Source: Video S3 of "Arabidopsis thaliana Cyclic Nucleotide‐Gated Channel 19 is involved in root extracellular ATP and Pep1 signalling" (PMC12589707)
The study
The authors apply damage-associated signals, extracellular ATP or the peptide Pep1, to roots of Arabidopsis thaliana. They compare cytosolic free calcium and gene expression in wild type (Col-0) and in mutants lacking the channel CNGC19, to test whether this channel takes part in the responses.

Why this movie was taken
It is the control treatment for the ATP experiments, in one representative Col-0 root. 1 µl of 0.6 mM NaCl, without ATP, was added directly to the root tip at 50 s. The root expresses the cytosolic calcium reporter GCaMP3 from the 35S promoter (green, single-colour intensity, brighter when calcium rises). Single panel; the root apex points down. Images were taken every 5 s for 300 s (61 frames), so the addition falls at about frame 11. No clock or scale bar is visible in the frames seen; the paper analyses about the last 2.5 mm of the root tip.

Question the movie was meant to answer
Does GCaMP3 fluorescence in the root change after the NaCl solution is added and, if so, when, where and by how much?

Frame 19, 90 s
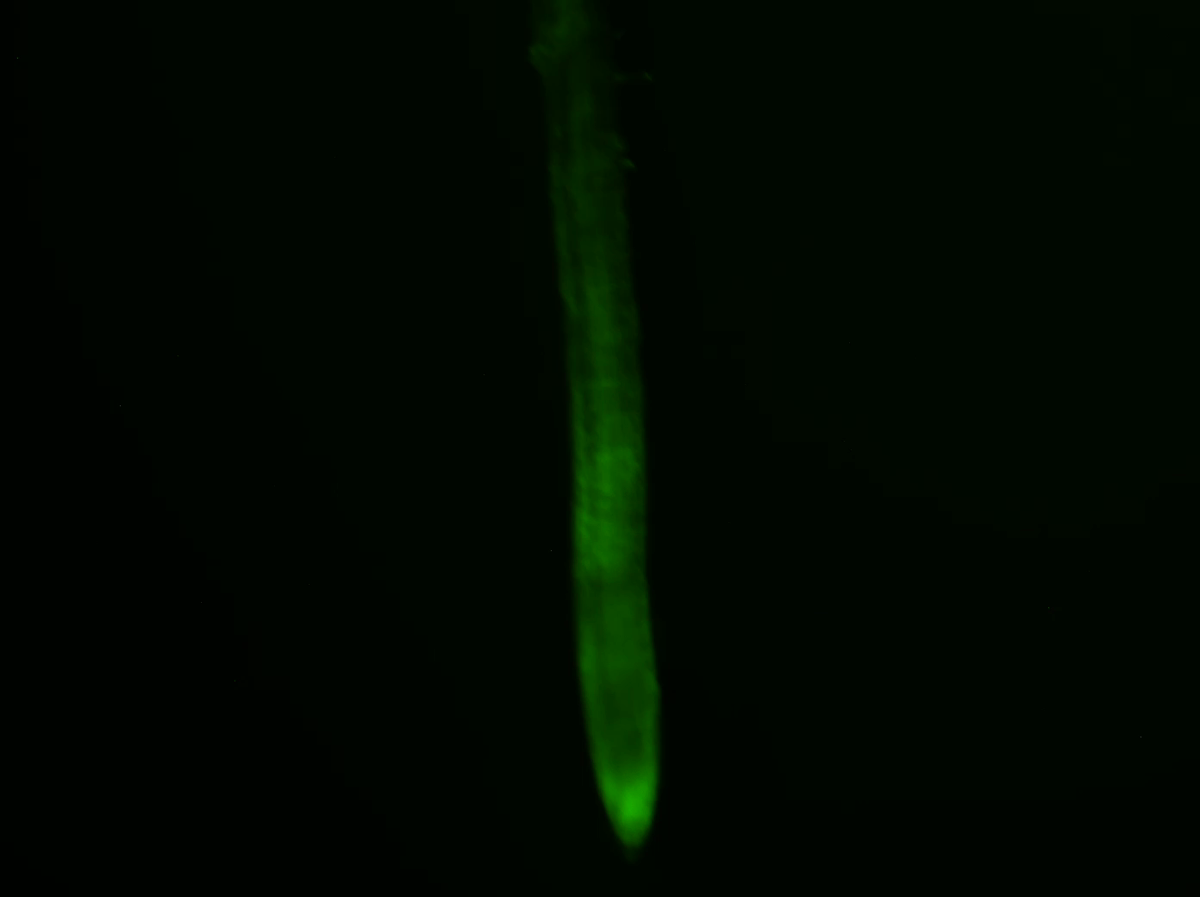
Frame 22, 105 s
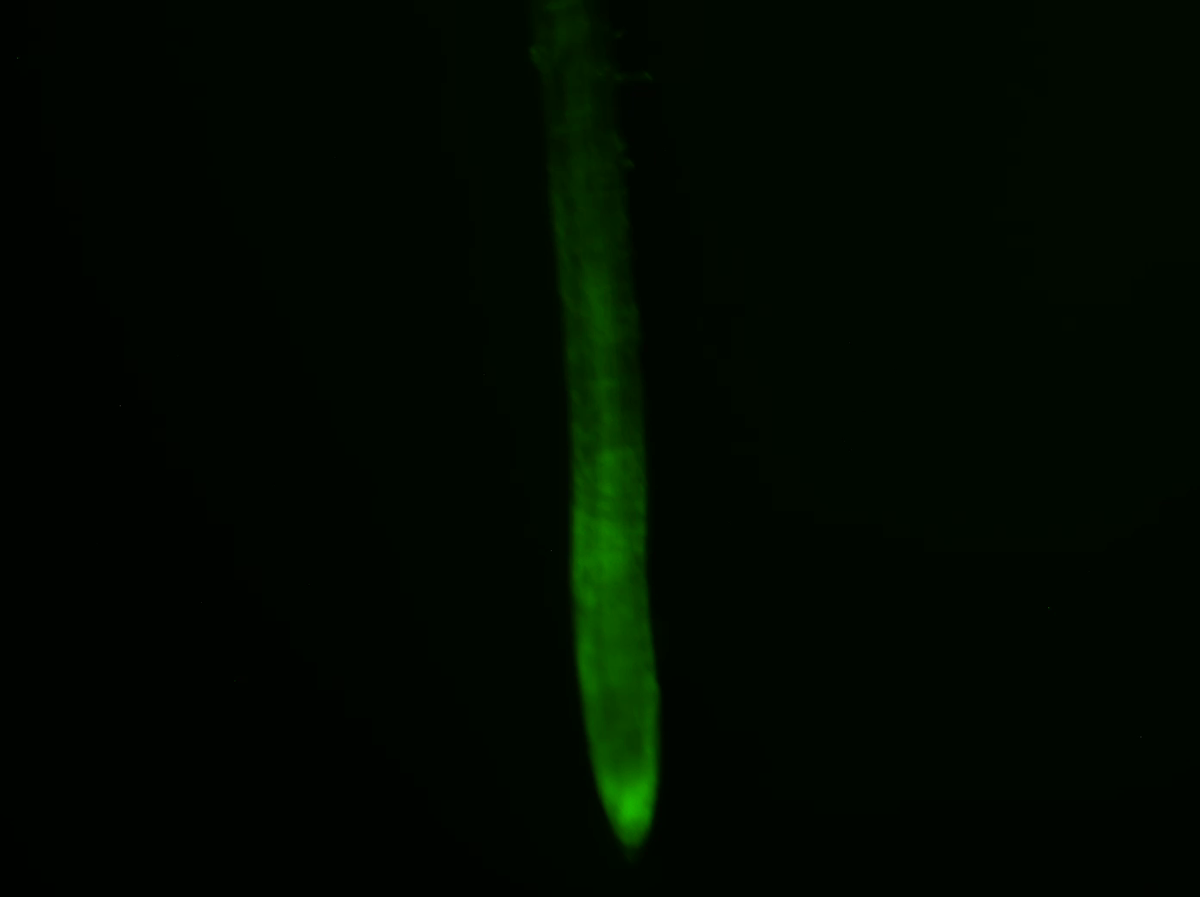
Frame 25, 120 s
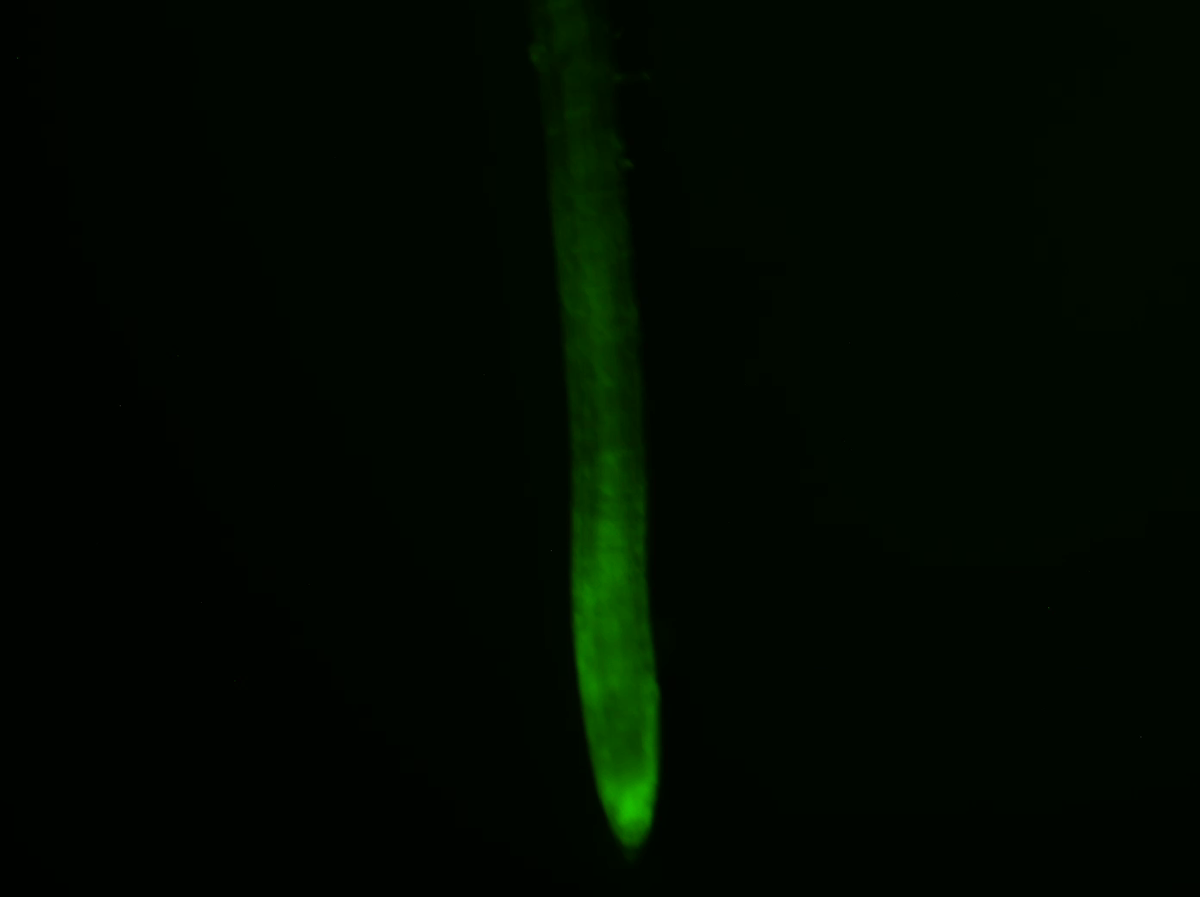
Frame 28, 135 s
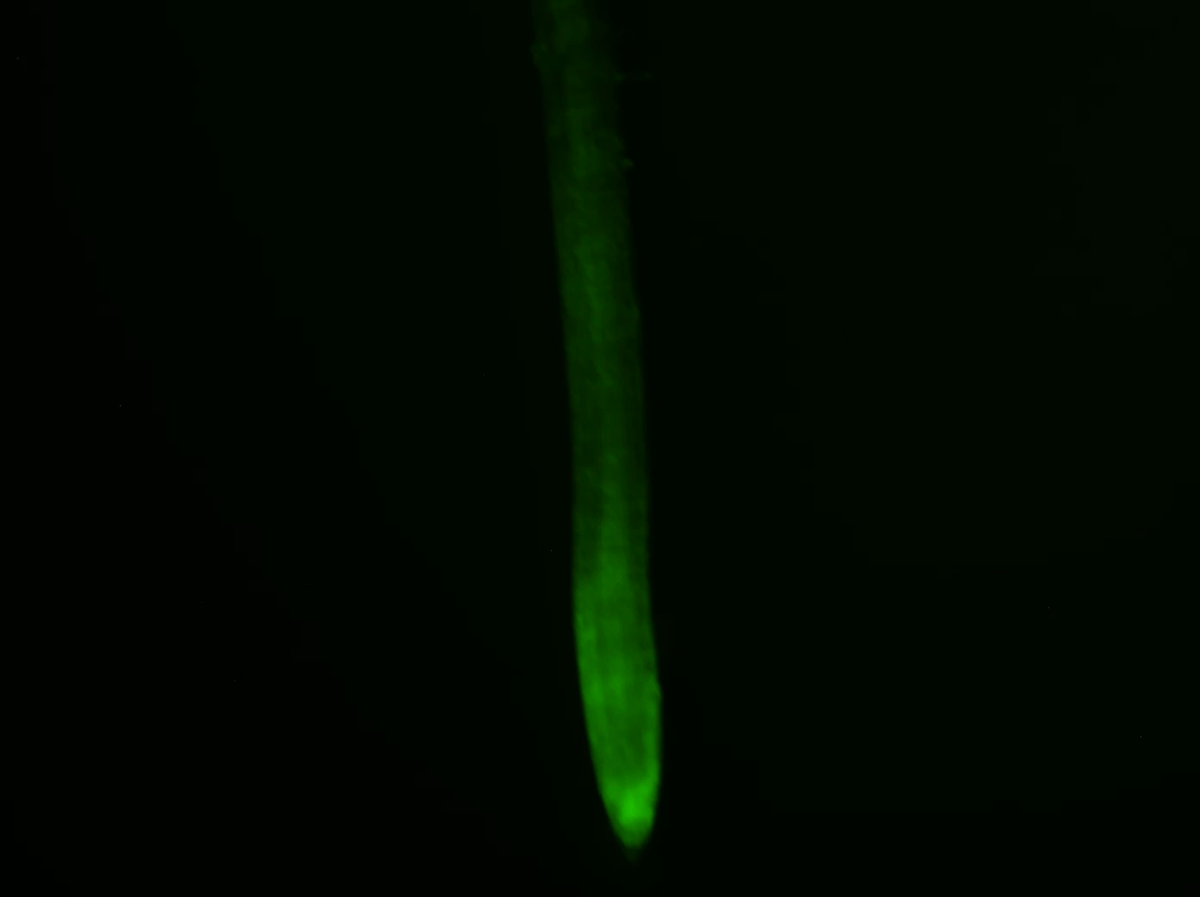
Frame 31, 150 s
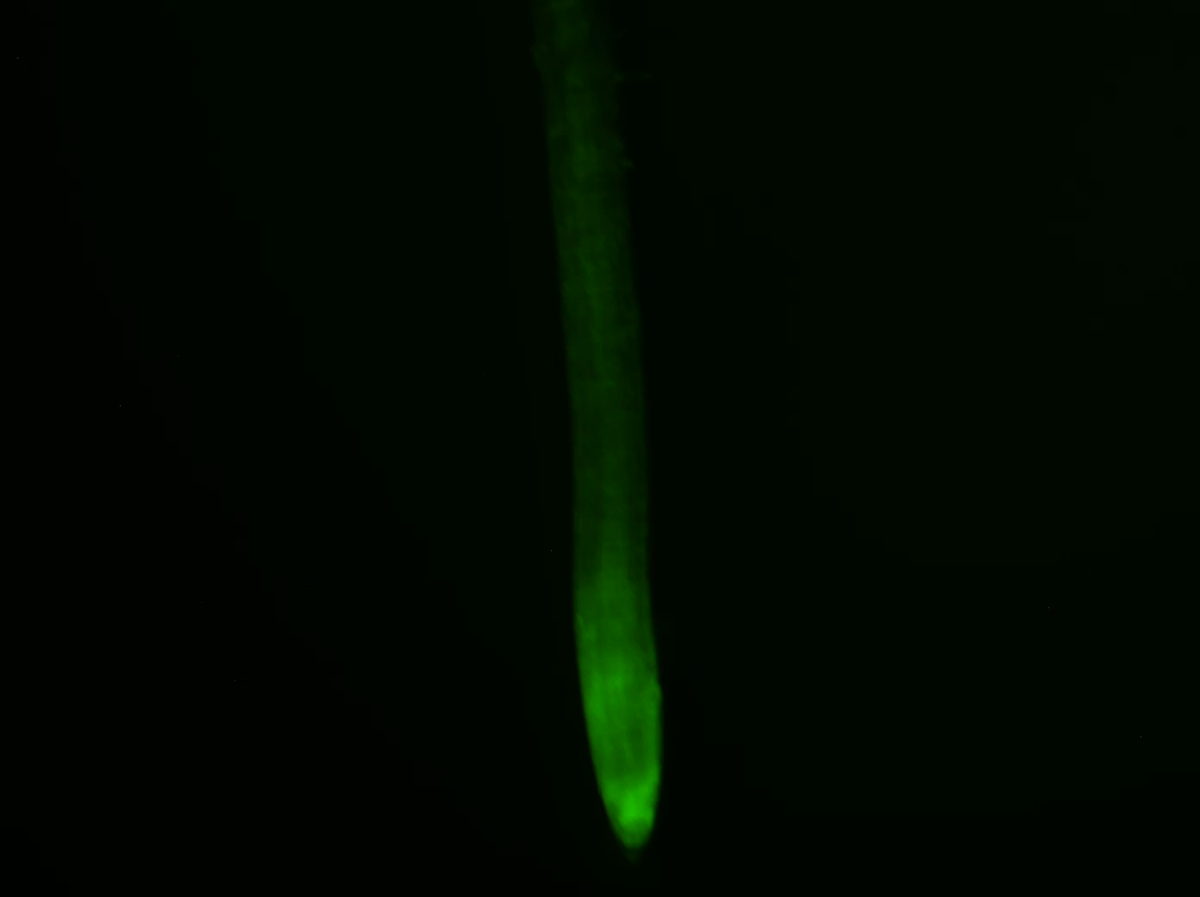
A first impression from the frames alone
The older root rises a second time, and its crest shifts shootward while the first response moves tipward. Seen: after falling to a low at about 90-95 s, older tissue brightens again by about a fifth to a third. It crests near 110 s close to the elongation zone and near 140 s in the oldest tissue, while the band enters the meristem. The earlier notes report the same order in a cngc19-1 root given NaCl. Inference: the travelling band may send a signal shootward, older cells may have an intrinsic second release, or inner tissue may respond later than epidermis. A two-phase control would matter when interpreting a second phase in ATP traces.

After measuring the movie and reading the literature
Older root brightens twice after a control drop
A drop of control solution made the older part of this Arabidopsis root brighten twice, about a minute apart, as the paper already plots; the claimed travel of the second rise towards the shoot was not shown in this movie and appeared in two of four measurable roots.

The claim that the second rise travels shootward fails its direct test in this movie. Crest time against distance has a slope of -0.3 s per 100 px with a confidence interval of -7.4 to 12, and half-rise times are flat. The late 140 s value comes from one patch at 700-780 px; tissue further up crests at 109-120 s. The interval is wide, so order is not shown rather than disproved. The tests of cause (cut root, store depletion, tissue reporters, calcium-insensitive marker) cannot be run on these files.

What remains is real. After the drop, tissue above about 500 px jumps at 65-70 s, falls to a low at 90-105 s, and crests again at about 110-143 s. With background taken beside the root, 8 of 8 bands rise again by 7-26%, and both flanks and the core take part in 3 of 3 bands. A small step in background and tip brightness at 105 s makes the two smallest rises (7%) insecure. Meanwhile the first response runs tipward, peaking at 90 s at 400 px and about 145 s in the meristem.

Of four measurable roots, three show a clear second rise (S3, S4, S1) and one a weak one (S2). Two of the four show a later crest with distance: the NaCl-treated cngc19-1 root (12.2 s per 100 px, CI 9.5-16.9) and the ATP-treated wild type (15.2, CI 3.3-31.8). Neither is clean. The first is flat above about 640 px and slightly reversed at its lowest bins; in the second the half-rise slope is only 2.4 s per 100 px. The mutant ATP root trends the other way. The two half MS controls jump in focus and cannot be used.

The paper already reports the second rise: the Fig. S1 legend gives 125 s in the subapical region for 16 wild-type roots after NaCl, and Fig. S2 compares NaCl with ATP. Those plots could not be displayed, only their legends read; Figs 1 and 2 were viewed. Along-root order was not found in what I read. The same lab earlier found control drops monophasic or silent; another group saw control-drop transients and suspected touch or hypo-osmotic shock.

My reading is a real two-phase response to a control drop, with a locally set second release the most likely mechanism (about 40%). That is inference. A returning signal or late inner tissue (about 20% each) stay open; in the ATP root the core gains most, which favours the latter there. The interest is low to modest.

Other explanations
1) Focus, movement or illumination artefact, about 8% overall, higher for the 700-780 px patch and the +7% bands. For: tip shifts about 10 px after the drop; background and tip ROI step at 105 s; compression refresh every third frame. Against: tip motion mostly over by about 95-100 s; frame-wide background moves about 2%; rise survives local background and no subtraction. My sharpness index (0.85-1.18) also depends on brightness, so it is weak evidence.
2) Inner tissue responding later than epidermis, about 20%. For: brightest along the axis in frames 22-28. Against: flanks rise again too, and in S4 more than the core (1.69-3.81x against 1.31-1.93x). But in ATP (S1) the core gains most (1.41-1.76x against 1.00-1.46x), which favours this rival there. Widefield imaging cannot assign tissue.
3) The tipward band sends a signal back, about 20%. For: in S4 the two limbs diverge from about the same region. Against: no ordered crest in S3; S2 trend is negative (-2.1 s per 100 px); no cut-root control.
4) Fluid spreading or drying, about 12%: not measured. Local background beside S4 and S1 roots is flat, but that does not image the liquid.

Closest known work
Nearest: PMC12589707 (source, opened): same control, second peak at 125-130 s. Left as new: only spatial order of the second crest, seen in 2 of 4 roots and not in this movie.
PMC10286661 (opened): GCaMP3 and aequorin; ATP peak 2 subapical, partly autonomous, apex-driven wave. Differs: control drops monophasic in aequorin, little GCaMP3 change.
PMC6943698 (opened): ATP at the apex drives subapical rises across an agar gap; control gave no rise.
PMC7503278 (opened): half MS drops raise GCaMP3 signal, ascribed to touch or hypo-osmotic shock, strongest in surface tissue; inward wave proposed. No along-root order of a second control phase in the passages read.
PMC7570281 (opened): touch response to liquid is monophasic.

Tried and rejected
First crop missed the root and was repeated. Half MS controls S7/S8 rejected as a comparison: focus or position jumps at addition, S7 jumps again later, and sharpness changes several-fold; their lack of a clear two-phase wave is not evidence. Row-median background was replaced by background beside the root because of the step at 105 s; the second rise survived. S1 tip saturates, but the bands used do not. Osmotic cause not adopted (diluent ambiguous). S2 decoded 59 of 61 frames, so its times are approximate. Searches on touch, osmotic and shootward waves found no description of this order, but cover titles and abstracts only. Pep1 movies S5/S6 not examined (limit of five).

